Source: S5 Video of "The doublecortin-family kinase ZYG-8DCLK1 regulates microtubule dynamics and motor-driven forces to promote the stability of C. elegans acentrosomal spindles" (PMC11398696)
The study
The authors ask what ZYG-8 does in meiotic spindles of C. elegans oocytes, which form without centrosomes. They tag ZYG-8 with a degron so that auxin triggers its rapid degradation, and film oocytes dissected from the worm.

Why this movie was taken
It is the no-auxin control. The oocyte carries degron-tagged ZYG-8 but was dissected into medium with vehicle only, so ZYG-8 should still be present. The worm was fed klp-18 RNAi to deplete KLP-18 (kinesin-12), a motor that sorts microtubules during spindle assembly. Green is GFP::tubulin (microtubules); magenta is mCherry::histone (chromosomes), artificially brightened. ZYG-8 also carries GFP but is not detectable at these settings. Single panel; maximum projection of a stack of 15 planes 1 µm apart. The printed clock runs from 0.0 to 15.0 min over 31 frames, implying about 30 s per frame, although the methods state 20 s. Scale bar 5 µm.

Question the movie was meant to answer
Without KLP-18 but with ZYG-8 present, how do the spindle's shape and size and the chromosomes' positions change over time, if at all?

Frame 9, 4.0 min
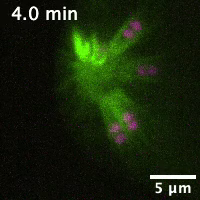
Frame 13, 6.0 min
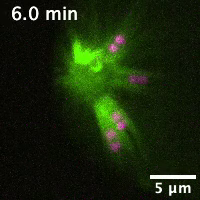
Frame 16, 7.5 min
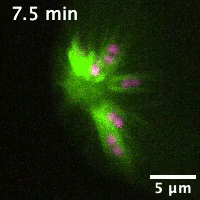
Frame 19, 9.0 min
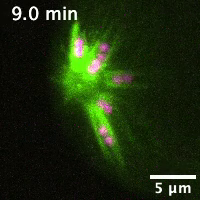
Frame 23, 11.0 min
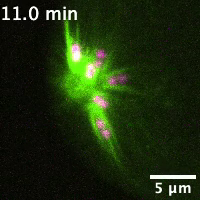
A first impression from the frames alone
Two chromosomes on one shared bundle move inward at different times. In the frames, the inner lower bivalent moves toward the centre first, between about 4 and 9 min, while the outer one lags and the pair becomes staggered. After about 9-11 min the outer one also moves in and their spacing stabilises or falls slightly. A single global trigger, such as anaphase onset acting equally on all chromosomes, or contraction of the arm as one unit, would predict more synchronous motion. Inference: each bivalent may change its force balance locally, for example through its own ring-associated plus-end force or its position along the bundle, or one may be physically blocked by the other. Tilt of the arm is an alternative, but it should move both bivalents in a related way.

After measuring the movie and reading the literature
One chromosome pair lags while its neighbours move
In one worm egg with a one-poled spindle, one of the four paired chromosomes that could be followed stayed far out for about three to four minutes while the other three came nearer the centre, and then it came in too; why it waited is not known.

The tests that would settle the cause cannot be run here: the movie is a projection, with no ring marker, no anaphase marker and no second oocyte of this genotype. The one comparable movie did not repeat the pattern (0 of 1). What follows is one late bivalent of four tracked, in one oocyte.

In this spindle, microtubule minus ends gather at a central pole and paired chromosomes (bivalents) sit on arms radiating outward. At 4 min the two lower bivalents lie side by side, about 6.5 um from the pole. By 8 min the inner one is at about 4.6 um and the outer one at about 7.4 um; the outer then comes in, to about 5.4 um by 11 min. The pole is placed by eye, but distances between bivalents agree: inner-to-right falls 5.7 to 4.2 um between 4 and 8 min while outer-to-right goes only 7.4 to 7.0 um. The outer bivalent's half-way time is 2.5 min later, range 1.0 to 4.5. Its slight outward drift is within pole error.

Tilt was tested with each bivalent's own two-lobe length. Hiding a contraction like its neighbours' would need the outer one to look about 1.6 times longer; it changed by 4%. Tilt does explain part of the inner one's later shortening.

Three results cut against the first reader's interpretation. The right and upper-right bivalents come in over the same minutes as the inner one, so a common trigger with one local delay fits. The 'shared bundle' forms only when two arms merge at about 3.5-5 min, which may itself have held the outer one out. And fibre signal beyond the outer bivalent grew mostly before it moved, so its late movement may be largely arm shortening.

In the bmk-1 mutant movie, two bivalents on a merged arm came in together and all five half-times overlap within error. Also, the degron strain without auxin is not fully normal in Fig 4C, so a strain effect is possible.

Homologues look paired at 15 min, so anaphase is not shown by the movie itself. The nearest paper opened reports oscillation, then coordinated inward movement, with inward forces opposing ring-linked ones. What is left as new is a lag in one bivalent. The source paper prints this oocyte in Fig 5C without describing the lag.

The lag is seen; its cause is untested.

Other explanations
1. Two arms merging shifted A passively, with a common trigger for all (about 20%, overlaps with the leading reading). For: side-by-side start. No test separates them.
2. Pre-anaphase oscillation on top of a common inward move (about 20%). For: oscillation is described in PMC4481507 and all visible bivalents still look two-lobed and paired at 15 min. Cannot be excluded.
3. Tilt as the sole cause (about 10%). For: the oocyte moves in z, and B's lobe separation falls 1.10 -> 0.82 um, so tilt explains part of B's later shortening. Against: to hide a real contraction of A, its lobe separation should have grown about 1.6-fold; it changed 11.5 -> 12.0 px. Distance divided by lobe separation, frames 8-10 to 15-17: A 5.2 -> 5.8, B 5.9 -> 5.2, C 5.6 -> 4.9. This assumes A's axis stays radial; it is not a 3D measurement.
4. Strain effect (under 10%, overlapping, untested): in Fig 4C the degron strain without auxin has no peripheral minus-end foci in only about 65% of 47 monopolar spindles, against about 97% of 154 for klp-18(RNAi) alone (read by eye). Misplaced minus ends in one arm could hold A out.
5. Blocking of A by B (under 5%): the gap reached about 3 um before A moved.
6. The lower arm contracting as one unit: excluded for frames 9-17, when spacing grew; compatible with frames 17-31, when spacing was steady or fell.

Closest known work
Nearest: PMC4481507 (opened). Same klp-18(RNAi) monopolar spindles; six bivalents move out, oscillate, then 'coordinately move inwards'; inward forces oppose ring-linked outward forces even under metaphase arrest; rings stay outside. Left as new: the measured 2.5 min half-time lag of 1 of 4 bivalents in 1 oocyte, an exception to 'coordinately' or a form of the oscillation.
PMC8963883 (opened in passages): klp-18(RNAi) bmk-1 monopoles; out in metaphase, back in anaphase; no per-chromosome timing in those passages.
PMC10329006 (opened in passages): 4D tracks of every chromosome in bipolar oocytes; warns that monopolar spindles may mislead.
PMC13455592 (opened in passages): bivalents lie parallel to bundles in klp-18(RNAi) monopoles; about tubulin isotypes.
PMC6138424 (abstract only): rings are removed at anaphase onset.

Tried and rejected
Automatic pole from fibre directions: ran to its search limit, not used. Fibre length past A with a fixed threshold suggested sliding; it was confounded by rising brightness, and its frame 7 value by the scale bar. Normalised thresholds weakened it, so I withdraw sliding of A. Tilt as sole cause: not enough for A. Blocking: gap opened first. No shared trigger: weakened, since B, C and D go in over the same minutes. Frames 1-4 for A were not used because the scale bar covers it. D could not be followed after 8.5 min.

